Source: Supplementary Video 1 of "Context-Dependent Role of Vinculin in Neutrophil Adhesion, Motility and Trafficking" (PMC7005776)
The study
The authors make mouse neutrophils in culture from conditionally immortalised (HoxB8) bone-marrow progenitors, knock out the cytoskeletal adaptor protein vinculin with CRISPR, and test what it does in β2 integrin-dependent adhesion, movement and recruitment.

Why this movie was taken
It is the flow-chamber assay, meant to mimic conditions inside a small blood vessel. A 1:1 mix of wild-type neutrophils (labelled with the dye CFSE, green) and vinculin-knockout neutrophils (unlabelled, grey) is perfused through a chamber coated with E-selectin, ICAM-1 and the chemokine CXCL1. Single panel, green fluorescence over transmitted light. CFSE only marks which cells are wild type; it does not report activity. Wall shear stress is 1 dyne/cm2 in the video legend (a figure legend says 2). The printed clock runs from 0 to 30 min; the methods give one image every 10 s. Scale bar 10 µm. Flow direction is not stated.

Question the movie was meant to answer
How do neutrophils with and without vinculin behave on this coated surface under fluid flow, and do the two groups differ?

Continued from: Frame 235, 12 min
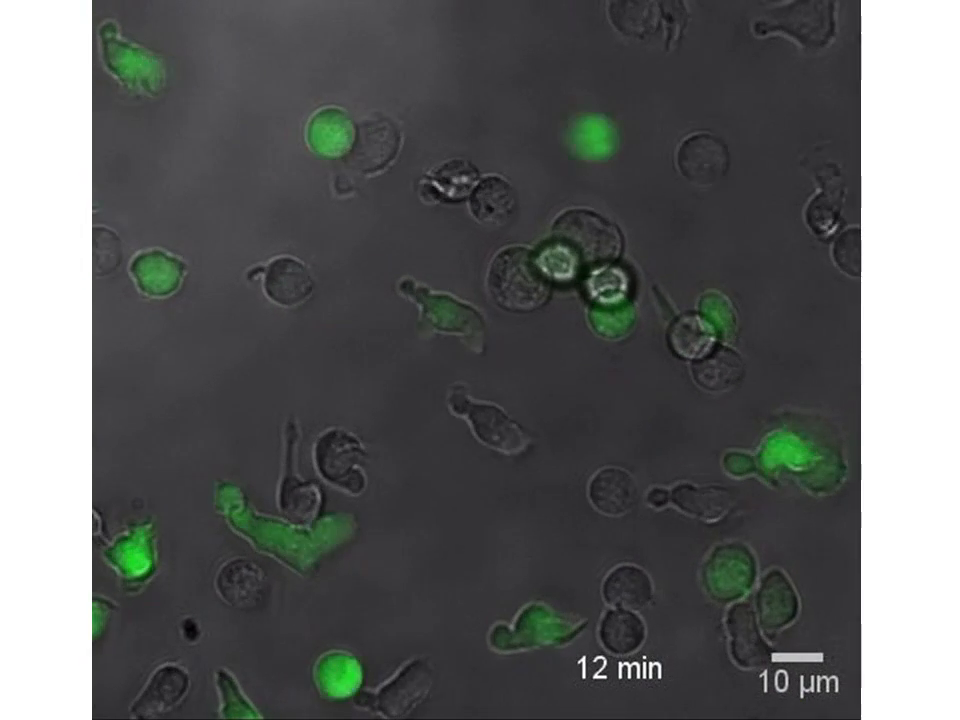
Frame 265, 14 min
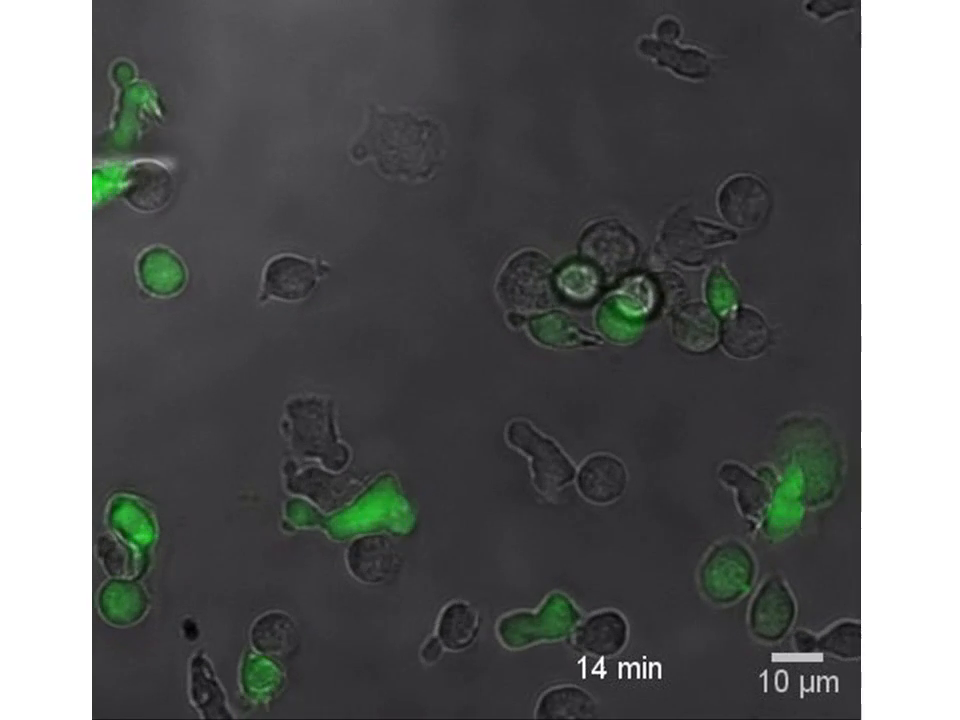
Neutrophils of both genotypes are now completing crawling cycles, bringing their rears forward after the front has extended. The elongated lower-left wild-type cell advances about 12 µm, gathering its body into the leading lobe; its brighter CFSE there probably reflects thickening. Its unlabelled neighbour keeps its long tail until late, then withdraws it and flattens, so rear release is slow but possible without vinculin, probably through myosin contraction and integrin bond turnover. The tailed wild-type cell no longer shows a long tail either. Near the central cluster, a wild-type cell crawls about 21 µm downstream, and an unlabelled one about 13 µm.

An unlabelled cell near the top spreads to about 17 µm, comparable to the flattened wild-type cell seen earlier.

The cluster stays within about 5 µm of its position and an unlabelled pair tumbles past it; at least one member probably settles and flattens downstream. Another unlabelled cell lodges against the advancing lower wild-type cell, while round cells of both types roll on. No consistent genotype difference emerges.

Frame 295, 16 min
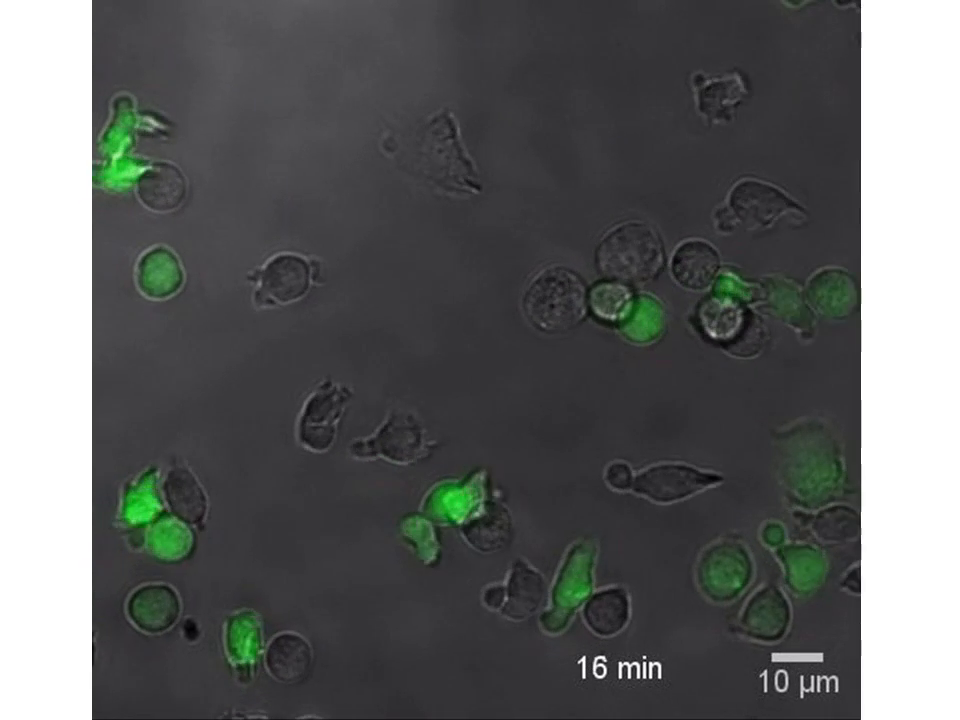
Neutrophils of both genotypes are now moving persistently downstream on narrow, polarised bodies. An unlabelled cell stretches into a spindle about 20 µm long and advances about 23 µm after its round neighbour leaves; another near the lower wild-type crawler moves about 15 µm. Both trail knobs, probably uropods, as does a wild-type cell crawling about 13 µm across the flow near the outlet, so this rear shape is common to both genotypes.

The broad unlabelled cell near the top remains flat until late, then gathers into a pointed leading edge; actin protrusion probably became restricted to one side. The flattened wild-type cell near the outlet stays spread.

Cell contacts both hold and move neighbours. The lower wild-type crawler accelerates late, and its round unlabelled neighbour shifts about 22 µm alongside it, perhaps towed. A wild-type arrival lodges in the inlet-side group. The central cluster splits late as a high-riding cell shifts downstream, suggesting that neighbour attachments remain fragile. No consistent genotype difference emerges.

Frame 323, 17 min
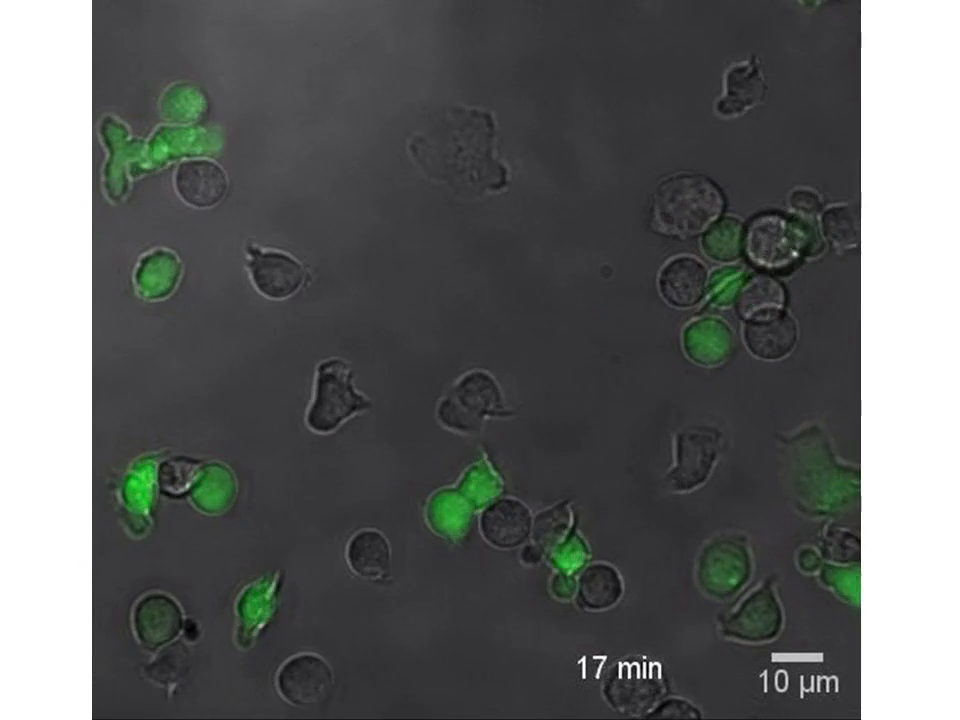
Neutrophils of both genotypes are alternating between spread and contracted forms rather than keeping a fixed polarity. The broad unlabelled cell near the top briefly gathers into a narrow, tailed body, then flattens again to about 20 µm, so its pointed front was transient; actin protrusion probably resumed around much of its edge. The unlabelled spindle broadens and stalls, showing that its directed run was not sustained. Another unlabelled cell flattens mid-journey, advances about 16 µm, then thickens. In the inlet-side group, a wild-type cell spreads downstream, its CFSE fading as it probably thins. The lower wild-type crawler shortens while its trailing knob, at first joined by a neck, swells and brightens and its front lobe dims; total CFSE barely changes, so cytoplasm is probably flowing back from front to rear.

The remaining central cluster holds, then abruptly breaks loose, rearranges and lodges against the outlet-side group. That jump suits flow drag overcoming a few surface or neighbour bonds, not crawling. Round unlabelled cells still roll slowly, and a round wild-type cell docks on the inlet-side group. Near the left edge, a strand briefly links an unlabelled cell to a displaced wild-type neighbour, perhaps a tether. No consistent genotype difference emerges.

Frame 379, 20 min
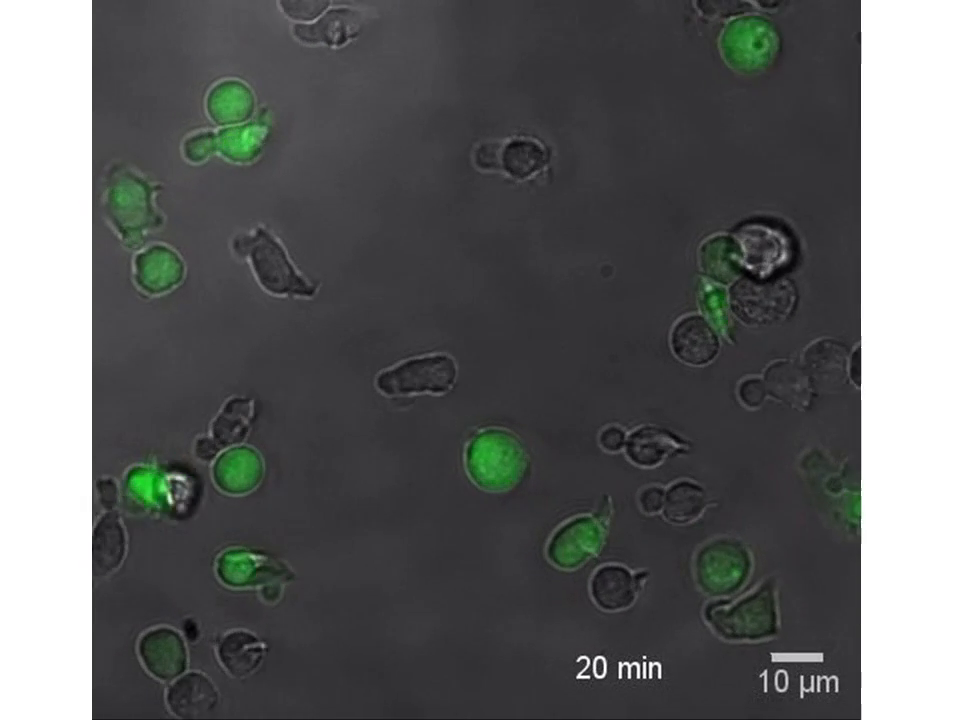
Neutrophils of both genotypes are now resuming directed crawling, and the longest journeys this time are by unlabelled cells. The unlabelled cell that had flattened mid-journey narrows again and travels about 32 µm downstream, and another frees itself from the central group and covers about 25 µm. Both trail knobs and advance gradually, which suits actin-driven fronts better than slipping. The stalled former spindle restarts in another direction, crawling about 17 µm across the flow to the outlet-side cluster; late on it lifts out of focus and shifts about 14 µm downstream, more like a slip. The broad unlabelled cell near the top narrows again, this time moving about 10 µm.

A trapped unlabelled cell stretches, squeezes past its round wild-type neighbour and crawls about 14 µm across the flow.

Wild-type cells also move: the inlet-side mass separates, and one member gathers into a tailed crawler while its round companion shifts about 9 µm alongside, perhaps carried. In the centre, the lower wild-type crawler draws its thinned former front into its swollen rear, becoming one large round cell that shifts about 14 µm, so it has probably given up its old polarity.

The outlet-side cluster sheds round cells of both genotypes, so contact-held cells remain vulnerable to flow. Longer unlabelled runs hint at a difference, but wild-type crawlers are fewer and more often encumbered by neighbours.

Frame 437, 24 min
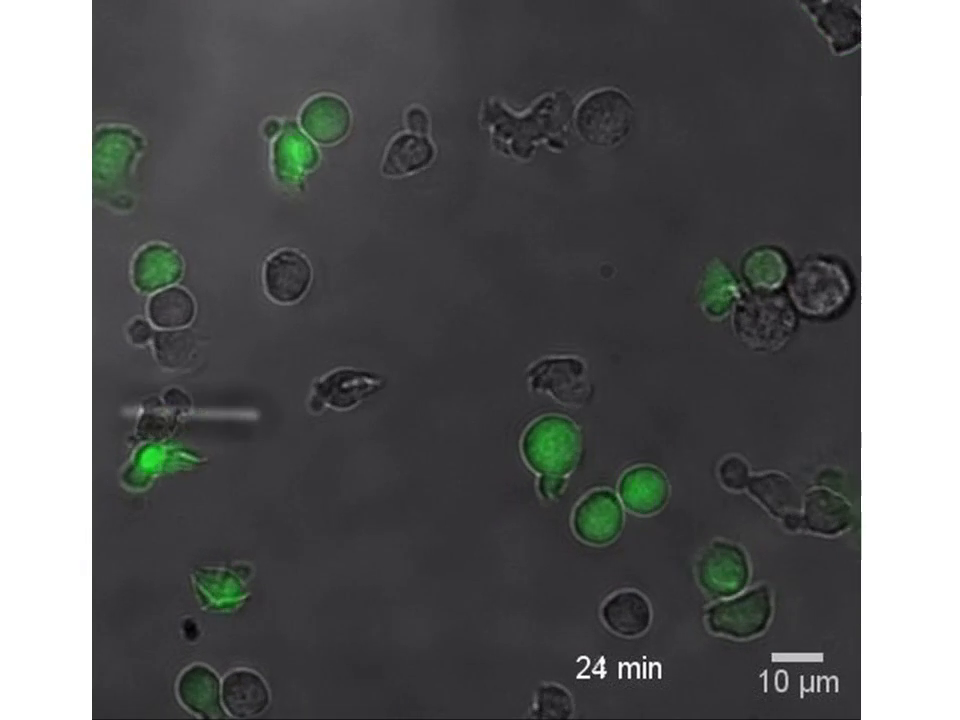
Neutrophils lacking vinculin again make the longest crawls, but stalls, turns and slips occur too. Two unlabelled cells advance about 24–30 µm nearly in single file, trailing knobs, and two others travel about 23 and 27 µm. One near the top turns across the flow, then partly upstream for about 17 µm, swinging its knob behind it, so drag alone cannot explain its path. Yet a formerly tailed unlabelled cell near the inlet side barely moves and rounds up, and another, ragged and poorly spread, slips about 60 µm in uneven jumps before holding.

The large round wild-type cell puts out projections and shifts about 11 µm; a freer wild-type crawler stretches to about 20 µm, moves about 6 µm, then rounds up. The difference could reflect weaker anchoring without vinculin, but so few cells cannot establish it.

Contacts remain temporary: a round wild-type cell, left by its unlabelled neighbour, rolls about 78 µm and stops against a wild-type cell. Conversely, a high-riding unlabelled cell in the inlet-side group settles into focus and turns ragged, probably exchanging neighbour attachment for integrin–ICAM-1 bonds.

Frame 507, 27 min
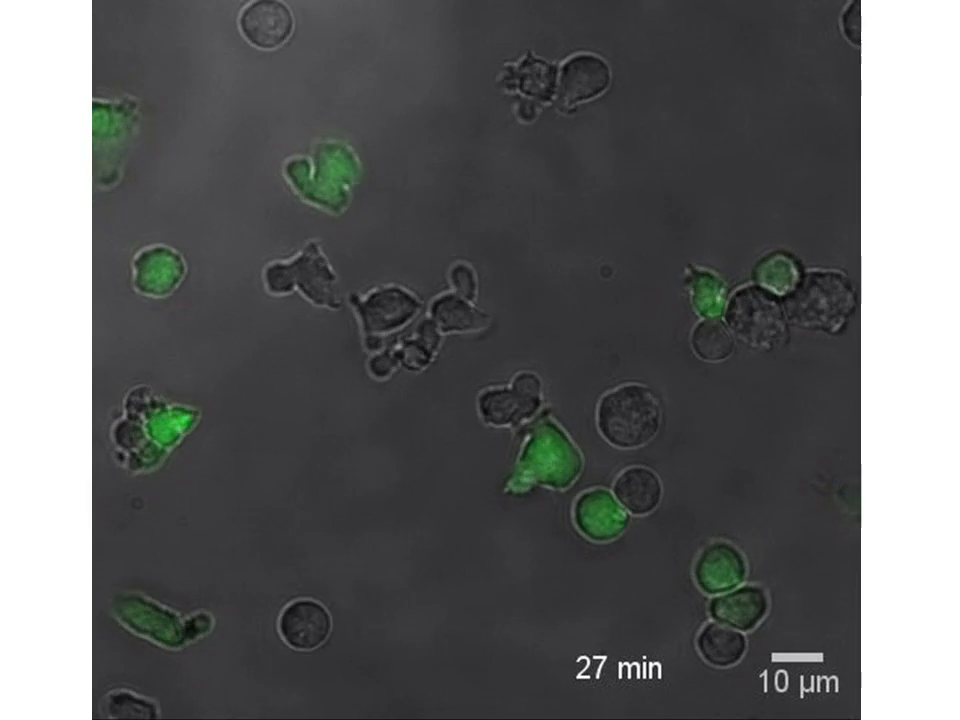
Neutrophils of both genotypes are crawling against the flow, while the longest paths again belong to cells lacking vinculin. A wild-type cell at lower left elongates and moves about 14 µm, mostly upstream, its knob trailing on the downstream side; a central unlabelled cell does likewise for about 11 µm. Their reversed polarity argues for actin-driven crawling rather than drag. Another unlabelled cell travels about 33 µm, mainly across the flow, and one from the inlet side goes about 40 µm, joining a stalled unlabelled cell.

A round unlabelled cell sprouts a small protrusion, broadens it into a ragged front and forms a rear knob almost in place, so polarisation precedes travel and needs no vinculin.

The upper wild-type crawler loses its round companion yet moves only about 7 µm before flattening, so neighbours alone may not explain shorter wild-type runs. Elsewhere an arriving unlabelled cell replaces a round wild-type cell, which rolls away. The genotype difference remains suggestive.

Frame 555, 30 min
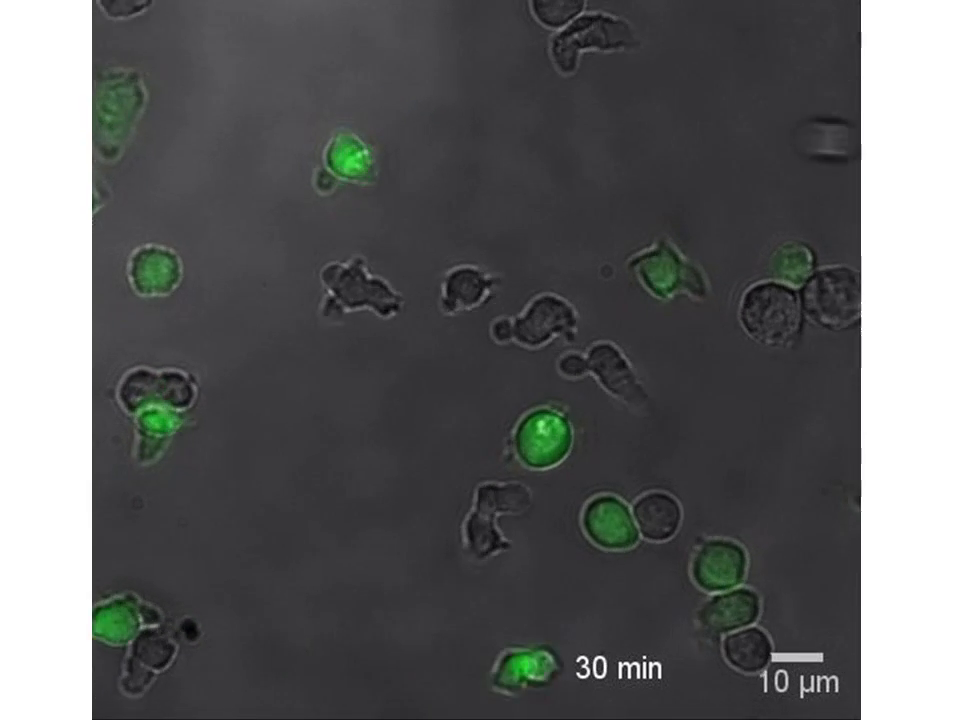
Neutrophils of both genotypes are still crawling at 30 min, with vinculin-knockout cells again covering the most ground. Three central unlabelled cells disperse downstream about 39, 16 and 16 µm, trailing knobs. Another leaves its wild-type neighbour and travels about 23 µm across and partly upstream, so drag alone cannot carry it.

The large central wild-type cell withdraws its tail and rounds up almost in place; the upper one thickens and gains a knob. Yet an outlet-side wild-type cell crawls about 9 µm upstream. The lower-left one draws in its rear knob, falls back about 3 µm, then resumes and ends about 7 µm further upstream with a new tail on its downstream side, so it renews its rear without turning round. A dark particle it had crept over stays fixed and is only debris.

A deformed wild-type cell slips about 33 µm quickly, while a large round unlabelled cell rolls away, so retention remains fragile in both genotypes.

Overall, vinculin is not essential here for arrest, spreading or crawling. Looser anchoring in knockouts remains a guess, needing tracks from many cells.

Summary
This chamber reconstructs recruitment in an inflamed venule. E-selectin slows flowing neutrophils, then CXCL1 and selectin signalling probably switch on β2 integrins that hold ICAM-1. At 0 min the surface was nearly bare, and by 2 min cells of both genotypes rolled stop-and-go, then arrested. Spreading began around 3 min. By 5–7 min both genotypes were crawling, sometimes against flow, which suits actin-driven protrusion rather than drag. From 10 min cells alternated between broad, flattened forms and narrow bodies with a rear knob, probably a uropod.

Adhesion never became permanent: cells slipped, and neighbour-held clusters broke loose until 30 min. Roughly 46 cells were present at 3 min but only about 28 at 30 min, while streaks of passing cells became rarer. Loss and departure therefore outran arrival, perhaps because fewer cells were flowing in.

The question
The movie answers partly. Clearly, neutrophils with and without vinculin roll, arrest, spread, polarise and crawl under flow: rounded and early spreading cells of both types appear at 3 min, and polarised crawlers of both at 10, 17 and 30 min. Wild-type cells made up roughly 40–45% of visible cells at both 3 and 30 min, so neither genotype was obviously retained better.

Movement hints at a modest difference. After 3 min, tracked knockout cells shifted a median of about 3.5–4 µm per minute against about 3 for wild type, with more net drift downstream. The gap was statistically clear only when faster slips were counted, and uncertain among elongated crawlers. It also appeared in cells free of neighbours, so crowding of wild-type cells alone does not explain it. Individual journeys overlap: one knockout went nearly 80 µm between 15 and 24 min, but one wild-type cell also ended about 80 µm from where it was at 8 min. This is one field with broken tracks, so no robust difference is established. Adhesion strength was not measured; weaker anchoring in knockouts remains a guess, and CFSE masks thin edges.

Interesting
Upstream crawling: cells of both genotypes sometimes moved against flow (knockouts clearly at 7, 8 and 27 min, wild type at 27 and 30 min). In other work, neutrophils on ICAM-1 go downstream unless Mac-1 is blocked, when LFA-1 supports upstream movement (PMC10651737), so the balance may vary between cells. The movement is fairly certain, the cause a guess. Test: track cells while blocking LFA-1 or Mac-1 at several shears.

Capture by neighbours: rolling cells repeatedly lodged against held cells, and the clusters later split or broke away (12–17 min). PSGL-1–L-selectin bonds or sheltered flow could explain this. The lodging is certain, the mechanism unknown. Test: block either molecule, or perfuse sparse cells.

Switching shape: cells spread to 17–20 µm, then narrowed, and one knockout near the top did so repeatedly (14–20 min). One wild-type crawler apparently emptied its front into its trailing knob and became round (16–20 min). Front–rear polarity may be unstable under uniform, surface-bound CXCL1. I am confident of the switching, not its cause. Test: image F-actin and myosin in both genotypes, varying CXCL1 density and inhibiting ROCK.

